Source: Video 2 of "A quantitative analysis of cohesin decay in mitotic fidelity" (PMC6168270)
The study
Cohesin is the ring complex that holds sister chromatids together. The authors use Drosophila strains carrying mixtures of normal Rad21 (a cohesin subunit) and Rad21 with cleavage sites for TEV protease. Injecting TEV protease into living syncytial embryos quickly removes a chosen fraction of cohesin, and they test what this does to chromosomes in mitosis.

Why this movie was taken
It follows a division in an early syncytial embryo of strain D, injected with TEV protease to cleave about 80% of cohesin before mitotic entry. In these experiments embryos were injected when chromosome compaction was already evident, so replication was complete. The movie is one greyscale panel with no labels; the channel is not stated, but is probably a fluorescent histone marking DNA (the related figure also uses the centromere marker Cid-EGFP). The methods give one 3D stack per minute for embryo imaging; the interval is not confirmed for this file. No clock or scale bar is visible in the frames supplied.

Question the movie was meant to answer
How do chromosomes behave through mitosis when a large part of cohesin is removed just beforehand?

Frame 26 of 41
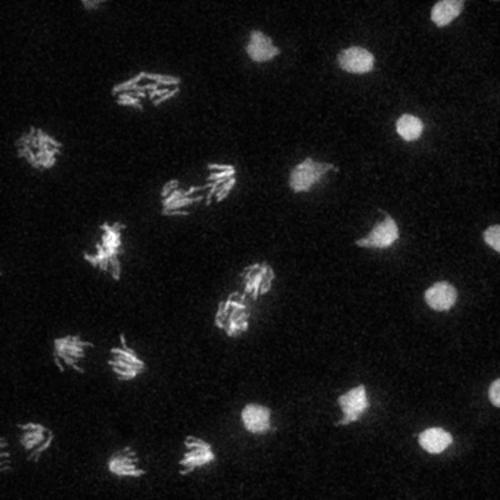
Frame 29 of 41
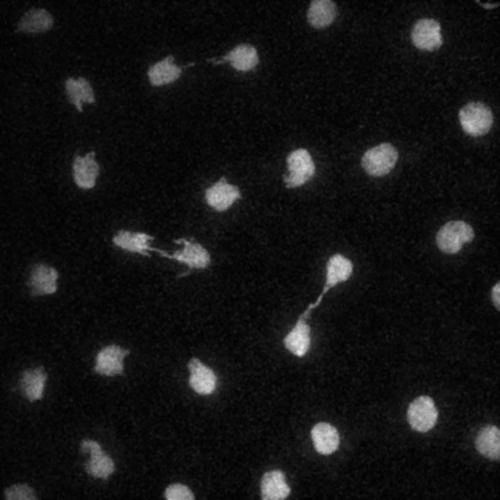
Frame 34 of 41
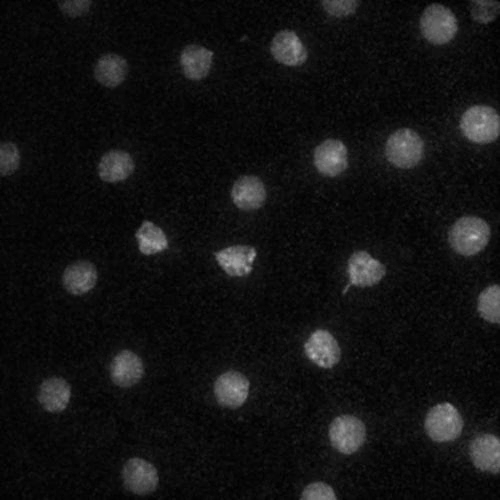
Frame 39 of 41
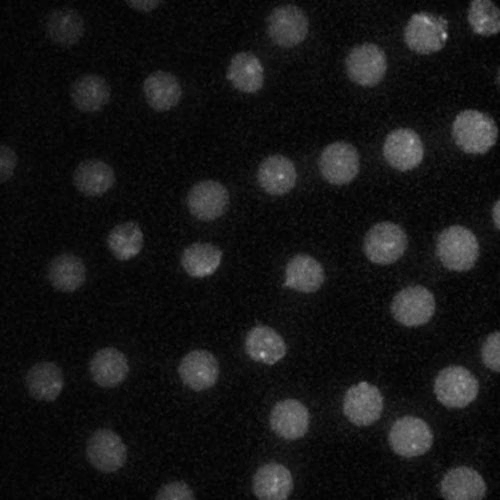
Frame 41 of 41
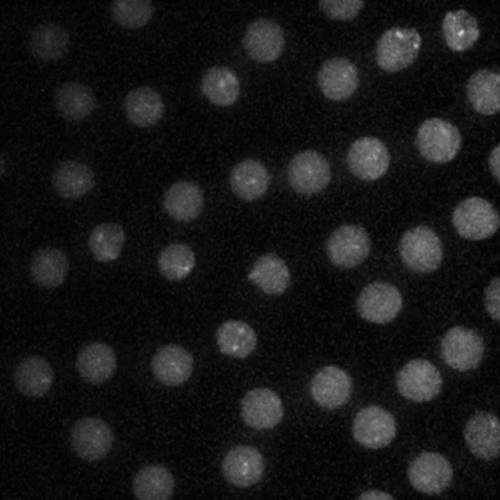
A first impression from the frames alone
Bridged daughters rebuild their nuclei later than same-age unbridged neighbours in the shared cytoplasm. Seen: daughters of the two strongest bridges stay brighter, mottled and angular at frames 31-36. The unbridged ball beside them, split by frame 26 like the central pair, gives smooth round nuclei by about frames 33-34. Known: fly cells can delay nuclear reassembly for lagging chromatin through midzone Aurora B. Inference: the delay may belong to each nucleus although exit signals are shared, either through such a feedback or because stretched chromatin mechanically hinders envelope closure. Daughters stay abnormal after the visible thread breaks. The ragged set also split about two frames later, so age explains part of its case.

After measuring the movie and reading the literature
Bridged sister nuclei look misshapen, but not late
In one fly embryo with most cohesin removed, daughter nuclei from two divisions left joined by a DNA thread looked angular and patchy for several minutes, yet they dimmed and swelled on about the same schedule, counted from their own split, as nuclei without threads.

What is missing comes first. There is one embryo, no envelope, import or damage marker, and no untreated division movie; the other video shows arrested metaphases. The cause of any difference is therefore untested.

The first reader saw that daughters of two thread-joined pairs stay bright, mottled and angular, and proposed that they rebuild their nuclei late. I tracked nuclei and counted time from each pair's own split, at 30 s per frame, comparing 4 strongly bridged daughters with 11 unbridged ones.

Lateness did not hold up. All 4 bridged daughters lose half their histone brightness within the unbridged range, 6.3-7.3 frames against 6.2-7.9. Across six definitions group means differ by at most 7 s, with 23 of 24 single values inside the range. Counting from a fixed separation between sisters does not make them late. The same clock does separate nuclei that split three frames apart. Some results lean the other way: the same-age unbridged pair is slightly faster in most definitions, and one ragged daughter is the slowest by 0.9 frame on an extrapolated fit. The brightness impression arises largely because bridged pairs entered anaphase about two frames late for their place in the mitotic wave, so neighbours in the same frame are older.

The odd shape is mostly real. On the outer contour, 6 of 6 bridged daughters, counting a thin-bridged pair, are more irregular than 11 of 11 unbridged. On the middle contour one central daughter falls within the unbridged range, and on an inner contour the central pair no longer stands out. Patchiness is early: 4 of 4 strongly bridged and 1 of 2 thin-bridged daughters exceed 11 of 11 unbridged at ages 5-7, but the same-age pair catches up by ages 8-10, and a simpler texture measure overlaps. These measures were chosen after seeing the movie.

Deformation by stretched or trapped chromatin fits best, at about even odds; damage after thread breakage and an envelope defect invisible in histone remain open.

The paper counts bridges and plots envelope-formation time by treatment, without splitting by bridge. Its Fig. 5A resembles the central pair but labels the thread 13 min, which I could not reconcile. The nearest work shows that trailing chromatids delay envelope reassembly in fly neuroblasts; bridged human nuclei are deformed under tension, and bridge-bearing hybrid fly embryos have irregular nuclei. What is left as new is small: an age-aligned comparison in a syncytium in which four bridged daughters show no histone-visible delay. An import reporter in embryos with many bridges would settle it.

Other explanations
(1) Bridge-triggered local delay of mitotic exit (Aurora B/Cdk1). Against: histone timing within 7 s on group means, and no delay when clocked from separation. For: the same-age ball is slightly faster in most definitions; ragged daughter 14 is the slowest; closure or import delays invisible to histone are untested. About 15%.
(2) Late anaphase onset makes them look younger in a shared frame. For: splits are 1.6-2.4 frames late for position and position-only timing puts them 1.3-2.8 frames late, which age alignment removes. Against: the ball is also up to 1.4 frames late and looks smoother. Explains the brightness impression (about 80%); as the whole story including shape, about 15%.
(3) Broken DNA, damage or chromosome loss. For: fragments in frames 31-34. Against: sister intensity ratios 0.86 and 0.76 are within 0.68-1.19 in unbridged pairs; no damage marker. About 15%, may coexist with tension.
(4) Noise, focus or contour choice. For: overlap in raw texture and at the 0.65 contour. Against: 6 of 6 against 11 of 11 at the outer contour; smooth neighbours in the same frames. About 10%.

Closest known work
Nearest: PMC5569077 (opened): trailing chromatids in fly neuroblasts delay completion of envelope reassembly and import. Same: fly, unseparated chromatin. Differs: cellularised cells with envelope markers; I have histone only and see no histone delay, which does not contradict it.
PMC6706241 (opened): slowed anaphase delays exit through Aurora B-Cdk1, S2 and human cells.
PMC12528419 (opened): human nuclei joined by intact bridges are deformed and under tension; nearest for shape.
PMC2760206 (opened): bridge-bearing hybrid fly syncytial embryos have irregular, asynchronous nuclei, fixed and not age-aligned.
PMC4958276 (opened): bridged nuclei in smc5/6 syncytial embryos are later eliminated.
PMC5451211 (opened): condensin-cleaved embryos with thick bridges; matched passages do not treat reassembly.
Left as new: an age-aligned comparison in a syncytium, 4 bridged against 11 unbridged daughters.

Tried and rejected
Plain coefficient of variation: inflated by noise in dim nuclei, replaced by an intensity-matched texture. Global phase correlation: misled by dividing nuclei, replaced by fits to nuclear positions. Position in the wave as the exit clock: makes bridged nuclei look 1.3-2.8 frames late, split time does not; split and position are correlated, so this leans on the late nuclei. Inner-contour shape: fails for the central pair. Area half-time: residual SD 1.7 frames and one outlier, excludes only large delays. Unequal chromatin shares as a bridge mark: rejected. Not possible: untreated control, envelope, lamin, import or damage marker; Aurora B inhibition.

